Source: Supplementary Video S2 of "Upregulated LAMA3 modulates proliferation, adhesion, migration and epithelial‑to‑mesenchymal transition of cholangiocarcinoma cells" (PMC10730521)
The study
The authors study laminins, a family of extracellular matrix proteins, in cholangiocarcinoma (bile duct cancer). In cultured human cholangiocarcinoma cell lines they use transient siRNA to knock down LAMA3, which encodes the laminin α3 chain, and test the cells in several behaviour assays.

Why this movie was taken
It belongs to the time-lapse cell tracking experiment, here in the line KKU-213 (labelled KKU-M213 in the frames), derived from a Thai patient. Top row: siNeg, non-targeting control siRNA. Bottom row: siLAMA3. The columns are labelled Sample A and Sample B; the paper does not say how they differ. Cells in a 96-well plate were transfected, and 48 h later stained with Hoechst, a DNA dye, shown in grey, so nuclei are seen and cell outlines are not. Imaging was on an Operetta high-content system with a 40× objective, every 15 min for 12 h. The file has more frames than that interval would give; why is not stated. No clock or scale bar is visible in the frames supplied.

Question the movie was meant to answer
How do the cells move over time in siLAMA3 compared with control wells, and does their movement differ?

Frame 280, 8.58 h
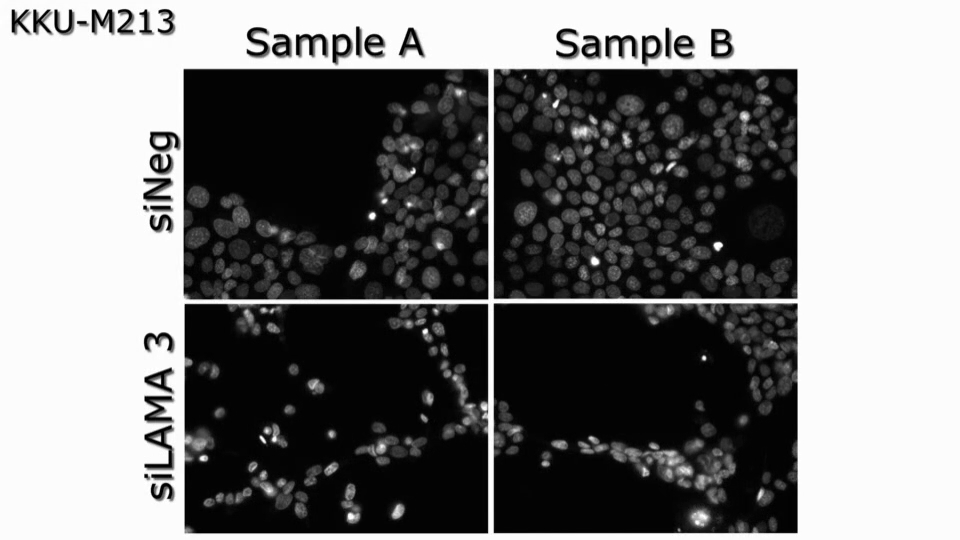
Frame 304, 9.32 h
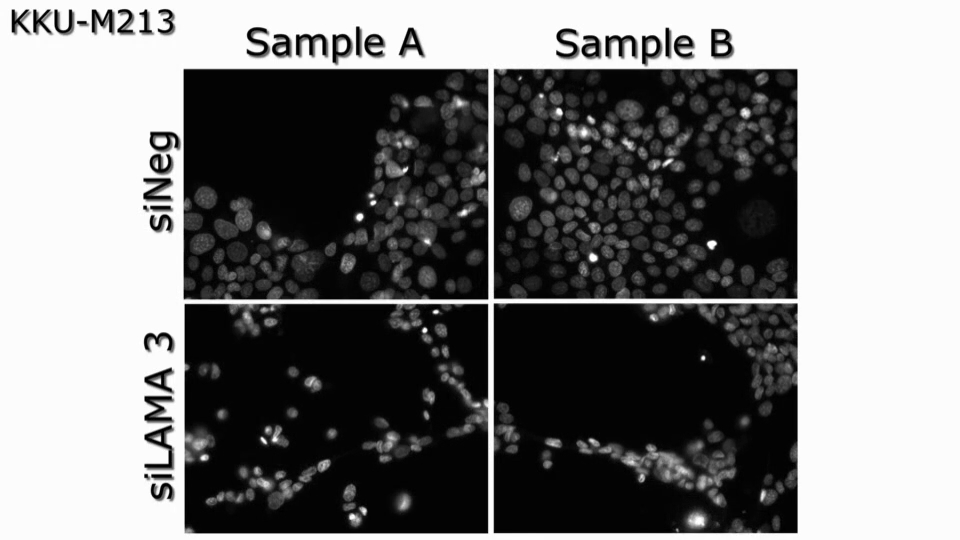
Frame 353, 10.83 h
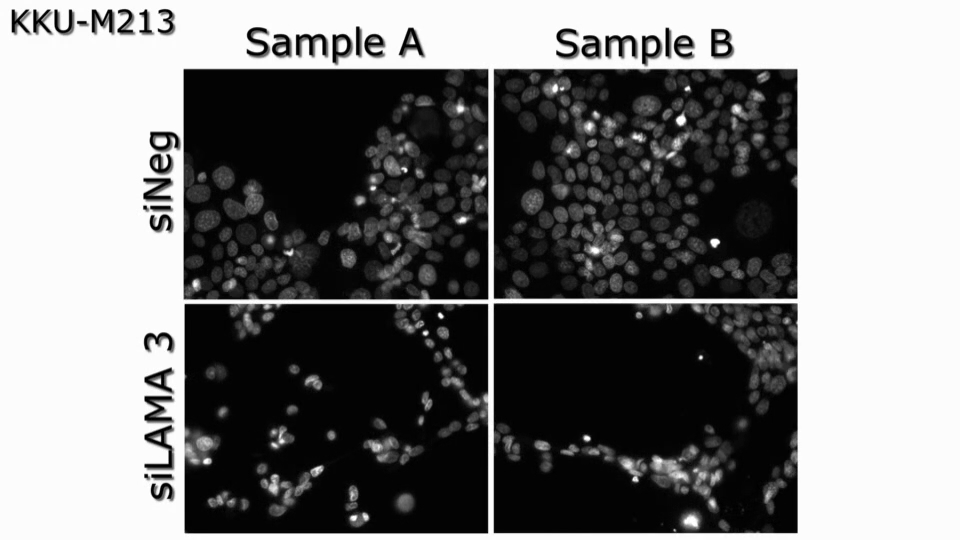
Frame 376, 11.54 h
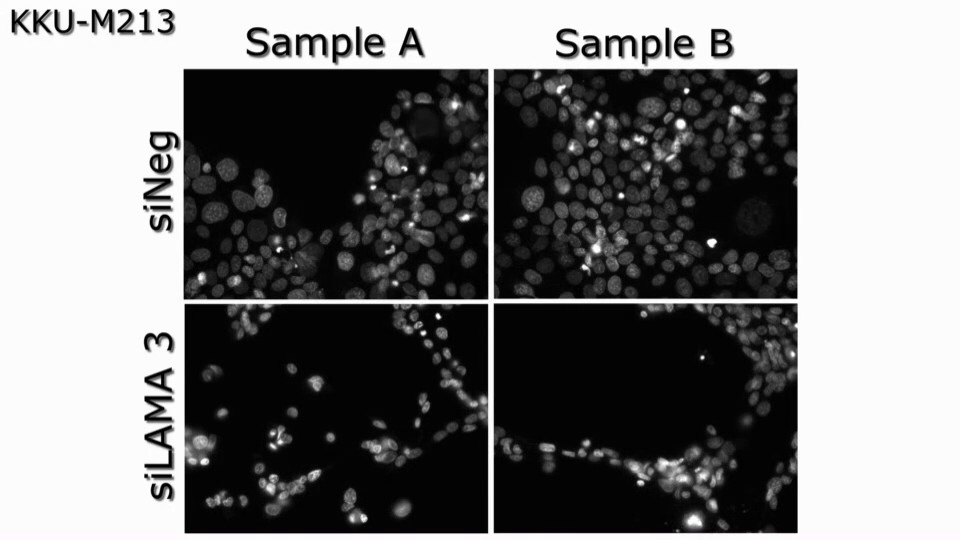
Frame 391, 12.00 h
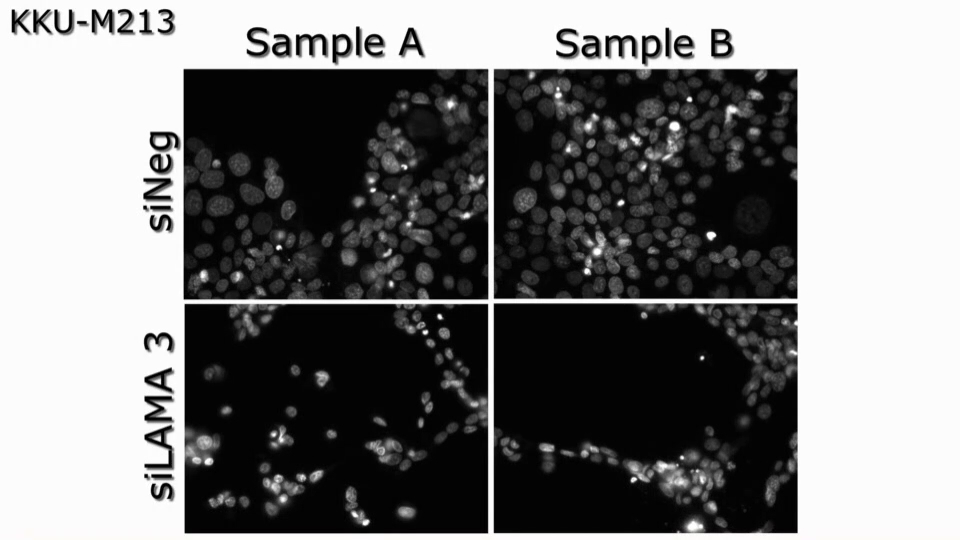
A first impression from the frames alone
Neighbours form a radial rosette about five hours after the dense body appears, and do not clear it. The dense body can be followed from about 5.5 h, near the lower field edge, riding upward with the sheet among evenly spaced oval nuclei. Only after about 10 h do nuclei on several sides lengthen, overlap and point their long axes at it, like petals, and they stay that way to the end. In other epithelia, neighbours usually extrude a dying cell by actomyosin contraction within tens of minutes to a couple of hours. A long silent phase followed by sudden radial recruitment suggests the body changed state late, for example by losing membrane integrity or a survival contact, or that the neighbours became contractile late. A third option is that a living contractile cell, not the dense body, is the centre of pull. No actin or caspase marker is present, so the extrusion reading is inference.

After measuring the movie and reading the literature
Neighbours suddenly converge on an old dense nucleus
In one spot of a control sheet of bile duct cancer cells, neighbours showed no net movement toward a condensed, dead-looking nucleus for about five hours and then closed in on it within half an hour, for a reason the movie cannot show.

What cannot be settled comes first. This is one event, seen only by a DNA dye, with no marker for death or contraction and no depth. The petals are weak, and the cause is untested.

In the control KKU-213 sheet a very bright, compact nucleus, probably a dead cell, rides upward with its neighbours. It is the same object in all 27 images from 5.5 to 12 h. It entered the field already condensed, so its age is unknown and five hours is a minimum.

The quiet phase and the pulse are real. From 6.0 to 10.25 h nearby nuclei show no net movement toward it (0.07 +/- 0.34 px per 15 min). In the two intervals from 10.5 to 11.0 h they move in by about 1.6 px each, then stop. None of about 75 control positions in either image matches, and 1 of 18 scorable bodies in the panel passes the random cut-off, with 0 of 9 in the other panels. It is rare but not unique: 4 of 4509 nucleus positions reach this level, at three sites, one beside a large nucleus about to collapse.

The petals are less secure. Nuclei lean radially at 11.0-11.75 h, but not at 12.0 h, and are not consistently more elongated than others. The film ends an hour after the pulse, too soon to say clearance failed.

A dim nucleus touches the body from about 7 h. At 11.0 h it is no longer recognisable; where the flow carries it lies a brighter lobe, gone by eye at 11.25 h. Another nucleus nearby condenses from 11.25 h. A fresh death could be the trigger, but both changes come after the pull begins and may be its result.

Elsewhere in the panel, mild convergence accompanies fresh condensation in 10 of 11 events, against 2 of 9 older bodies. That favours a new event over slow recruitment to an old body, though only 1 of the 11 is strong and the positions were hand-picked. I put a new local event at about 0.4; a late change in the body, a living contractile cell and passive crowding share the rest, because the flow cannot separate centres this close.

In the text passages and figures checked, the paper reports speed and unchanged cell death but not this. Neighbours closing on dying cells, stalled extrusion and retained pyknotic cells are known. What remains new is the timing, once. A caspase sensor, an actin reporter and z-stacks would decide it.

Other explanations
1. The old body itself changed late (lysis, loss of contact), the first reader's lead. For: visual centre; area grows after 10.75 h. Against: position and size steady until then, and growth coincides with overlapping nuclei; saturation hides true brightness, so not excluded. About 0.2.

2. A living contractile cell, possibly the touching cell, is the centre. Flow maxima lie 8 and 16 px from the body; body and companion cannot be separated. About 0.2.

3. Passive crowding or folding of a dense sheet. For: dense clumps elsewhere give higher alignment values (0.4-0.47) than this site, and similar convergence occurs at two other sites in the film. Against: the pulse is brief and centred near the body. About 0.2.

4. Artefact: held frames, panel-wide refocus or a swapped object are excluded by checks. Focal stacking does not give inward motion over four ring sizes, but can explain part of the petal look.

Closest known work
Nearest: PMC7810754 (opened). Neighbours push lamellipodia and an actomyosin cable toward an apoptotic cell as caspase-3 rises; typical extrusion 60 min; with alpha-catenin knocked down on nonadhesive patches it stagnates over 6 h. Same: inward neighbour movement on an hour scale, and stalled cases. Left as new: only the order, a quiet phase of about five hours and then a half-hour pulse, in one event.

PMC4337653 (opened): with extrusion blocked, pyknotic cells stay in plane without a contracted ring; about half of HPAF II cells did not extrude. Same: retained dead nucleus. Differs: no late convergence in the passages read.

PMC7349681 (opened): review; neighbours elongate and extend beneath the apoptotic cell.

PMC10907354 (opened): entosis review; crescent host nuclei. No vacuole or clear crescent is shown here.

PMC10108703 (not opened, abstract only): extrusion cascades in fly EGFR mutants.

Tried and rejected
Held-frame, focus and identity artefacts: rejected. Petal alignment by structure tensor (early high values lie where the panel edge cuts the ring) and per nucleus: weak. Distance to the nearest eight nuclei: unusable, overlapping nuclei merge. Pull centre from the flow maximum: too imprecise. Single-interval flow maxima: larger ones exist elsewhere (up to 2.2). My earlier reading that the companion's place emptied to background at 11.0 h: withdrawn, because that patch moved with the body and flow puts the nucleus under the bright lobe. My earlier 11 of 11 fresh-condensation count: corrected to 10 of 11 with a nucleus-centred null. Apparent S1 hit: rejected by eye. Radial look in siNeg Sample A: folds in large dim nuclei. How often touching nuclei vanish elsewhere: not run, segmentation not reliable enough.

